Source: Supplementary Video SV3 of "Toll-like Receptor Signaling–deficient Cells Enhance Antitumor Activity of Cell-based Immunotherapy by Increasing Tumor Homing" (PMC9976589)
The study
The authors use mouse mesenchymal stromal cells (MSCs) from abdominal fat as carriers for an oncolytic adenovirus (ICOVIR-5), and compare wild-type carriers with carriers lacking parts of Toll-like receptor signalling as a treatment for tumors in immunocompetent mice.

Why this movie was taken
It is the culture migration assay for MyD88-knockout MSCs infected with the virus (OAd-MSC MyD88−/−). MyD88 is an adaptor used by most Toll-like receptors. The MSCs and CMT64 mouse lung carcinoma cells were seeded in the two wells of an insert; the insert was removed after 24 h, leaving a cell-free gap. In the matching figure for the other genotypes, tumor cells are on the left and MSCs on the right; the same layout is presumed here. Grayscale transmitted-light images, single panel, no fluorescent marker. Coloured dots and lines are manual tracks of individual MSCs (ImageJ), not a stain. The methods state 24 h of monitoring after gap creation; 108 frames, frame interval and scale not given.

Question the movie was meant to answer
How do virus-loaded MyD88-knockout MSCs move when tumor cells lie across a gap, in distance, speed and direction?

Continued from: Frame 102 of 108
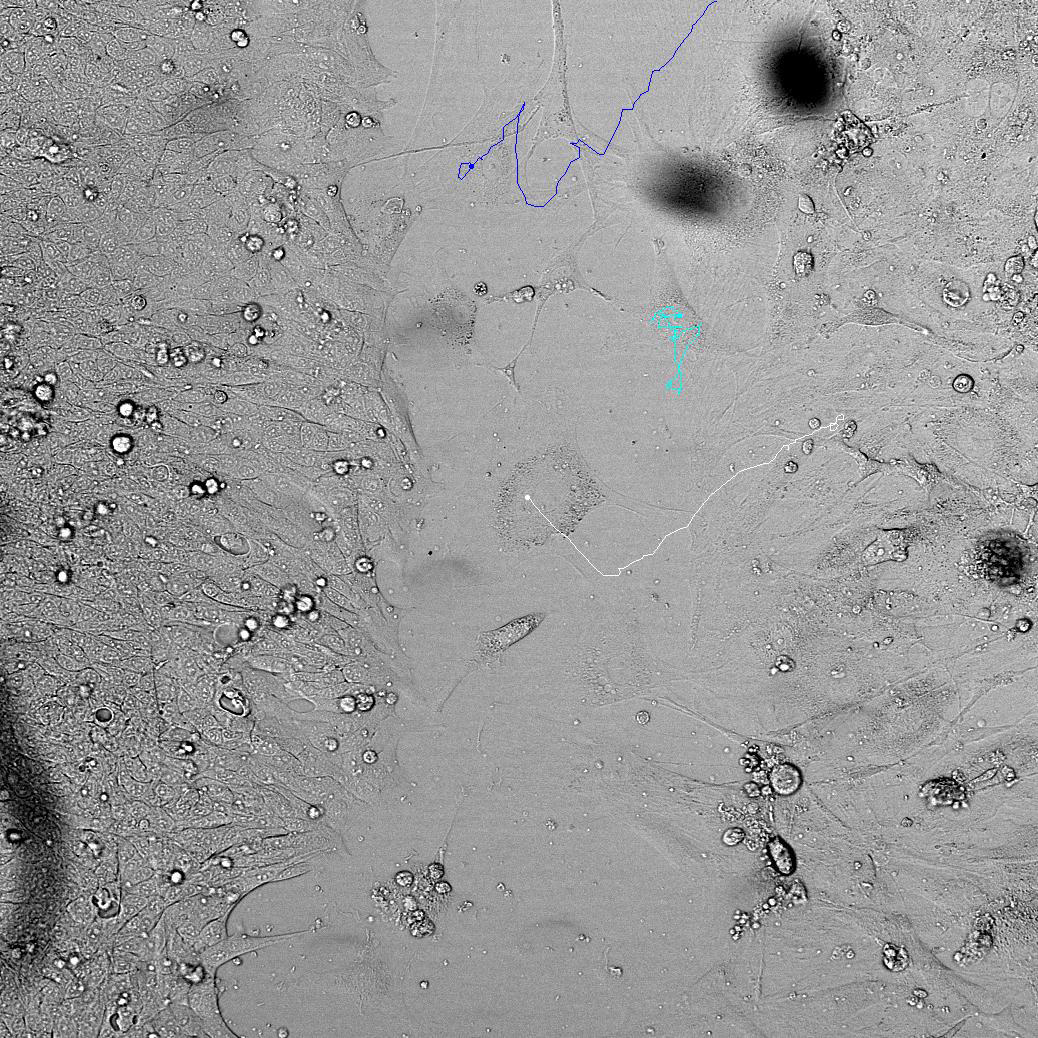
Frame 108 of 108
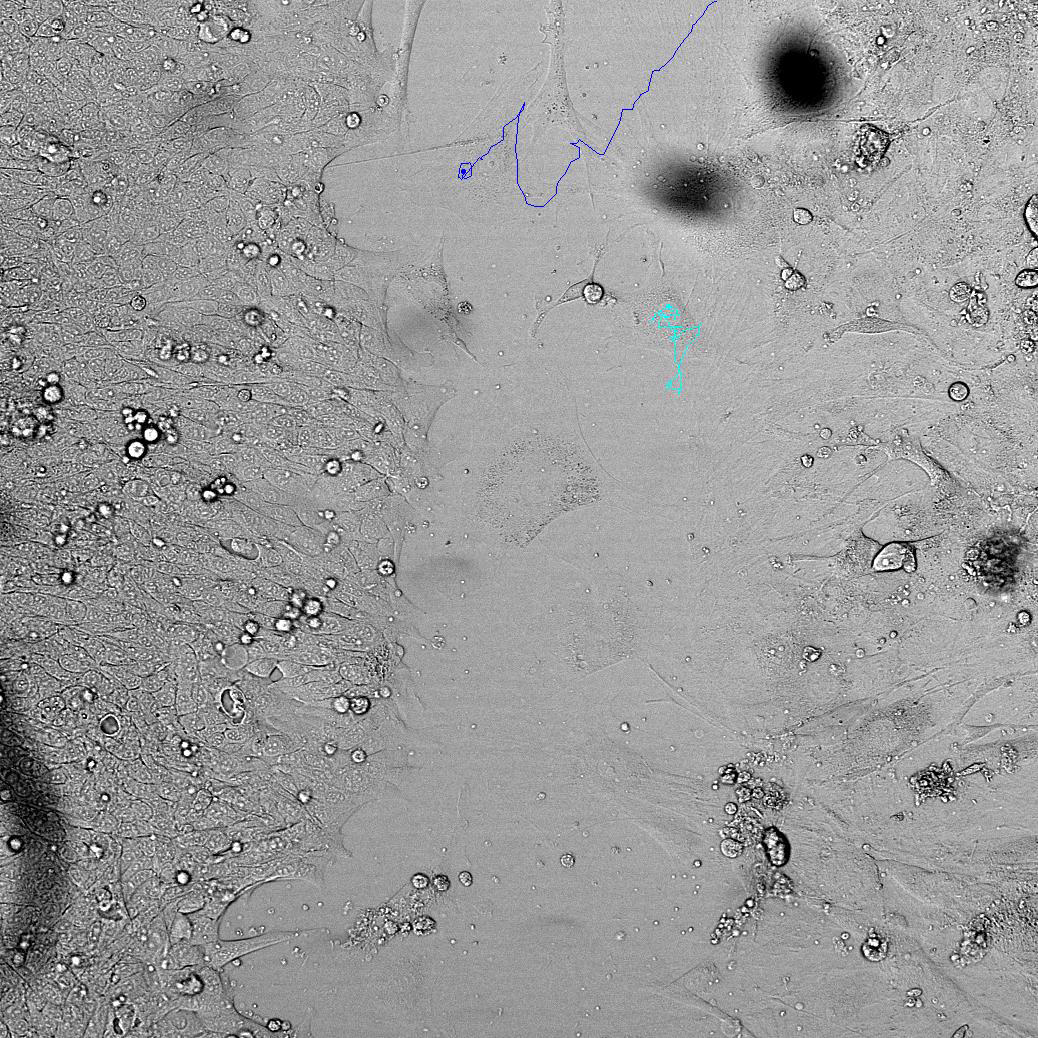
The virus carriers end with one more arrival, but still without a shared march. The granular spindle MSC draws its processes in, becomes compact and travels steadily to the carcinoma edge, where it ends as a granular patch at the margin. Its contraction was therefore part of travel, perhaps because fewer adhesions resisted it; being unmarked, it adds nothing to the tracks. The granular disc instead stalls, its rear edge straightening as its front stays spread, while the two remaining upper tracked cells make only tiny loops or stay put.

Other carriers lose their shape. The beaded, branching MSC in mid-gap contracts into a bright sphere on thin arms, which may or may not be reversible, as two earlier carriers re-spread after rounding. In the lower cluster, the smooth sphere turns granular and shrinks to a ragged clump without daughters, so death now fits better than mitosis; its cause is not reported here, and wild-type mouse fat MSCs did not replicate this virus in other work (PMC5542197).

The upper carcinoma margin pulls back into a smooth arc, and the gap remains open. From this movie alone, MyD88's contribution cannot be judged.

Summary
Virus-loaded MSCs crawl as individuals by actin protrusion, adhesion and myosin-driven rear retraction, while carcinoma cells advance as a cohesive sheet. If 108 frames span the stated 24 h, one frame is about 13 min. From frames 1 to 9 (first 2 h), MSCs mainly protrude; the leader moves a short way and frees its tail. By frame 25 (about 5.5 h), front cells gain ground in bursts while others stall or reverse. The leader snaps back toward its anchored lobe by frame 35, then travels along the gap by frame 49 (about 11 h). Behind the margin, one carrier rounds and divides into two (frames 35–38). One MSC reaches the tumor edge by frame 63 (about 14 h), and several more arrive by frames 77–108. The leader rounds, re-spreads and disappears at the tumor margin. The carcinoma margin advances from the start, covering nearly a tenth of the original gap by frame 17, almost a fifth by frame 49 and about a third by frame 77, then stalls. Some carriers collapse into blebbed clusters, probably dying, and the gap remains partly open.

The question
Partly answered. MyD88-knockout carriers can cross, with a net bias toward the tumor but variable courses. At frame 63, eight of eleven visible tracks end nearer the tumor, the longest covering nearly the original gap width; the other three stay local. Speed is intermittent: creeping, pauses and fast runs, one covering about a fifth of the gap in five frames (56–61). Direction includes reversals and travel along the gap (frames 25–49, 63, 108). Absolute distance cannot be given without scale; ended tracks, marker jumps and two markers that merge on one cell near frame 72 add error. The companion movies of wild-type and TLR4-knockout carriers also show some MSCs reaching the tumor side and others stalling, so crossing itself does not require loss of MyD88; single fields cannot rank the genotypes. In other work, infected wild-type mouse MSCs migrated toward CMT64-derived cells as well as uninfected ones (PMC5542197), but open space alone could produce the bias seen here, so chemotaxis remains untested without a tumor-free gap.

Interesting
First, the leader stretches between two lobes, then loses its tail, jumps back and reverses (frames 17–49). Stored tension may override its front in setting polarity. The reversal is clear; the mechanism is moderately likely. Cutting the link by laser, inhibiting myosin or measuring traction forces would test it.

Second, rounding has three outcomes in these carriers. One divides (frames 35–38); the leader (frames 50–77) and another front cell (frames 61–98) round and re-spread; others break into granular clusters. Rounded shape therefore cannot be scored as death. Wild-type mouse fat MSCs did not amplify ICOVIR-5 or show cytopathic effects in other work (PMC5542197), so the losses need not be viral lysis; apoptosis, innate sensing or culture stress could act, and knockout cells could differ. Viral-gene and caspase reporters, with uninfected knockout MSCs, would separate these.

Third, the carcinoma margin trades smooth arcs for lamellae from the first frames, yet later re-forms a large smooth bay (frames 53–60) that fills as MSCs arrive (frames 63–77). Falling edge tension, proliferation or MSC signals could contribute; the advance is clear and begins before any MSC contact, so MSC influence is speculative. Carcinoma facing an empty well, MSC-conditioned medium, actin imaging and proliferation block would distinguish them.

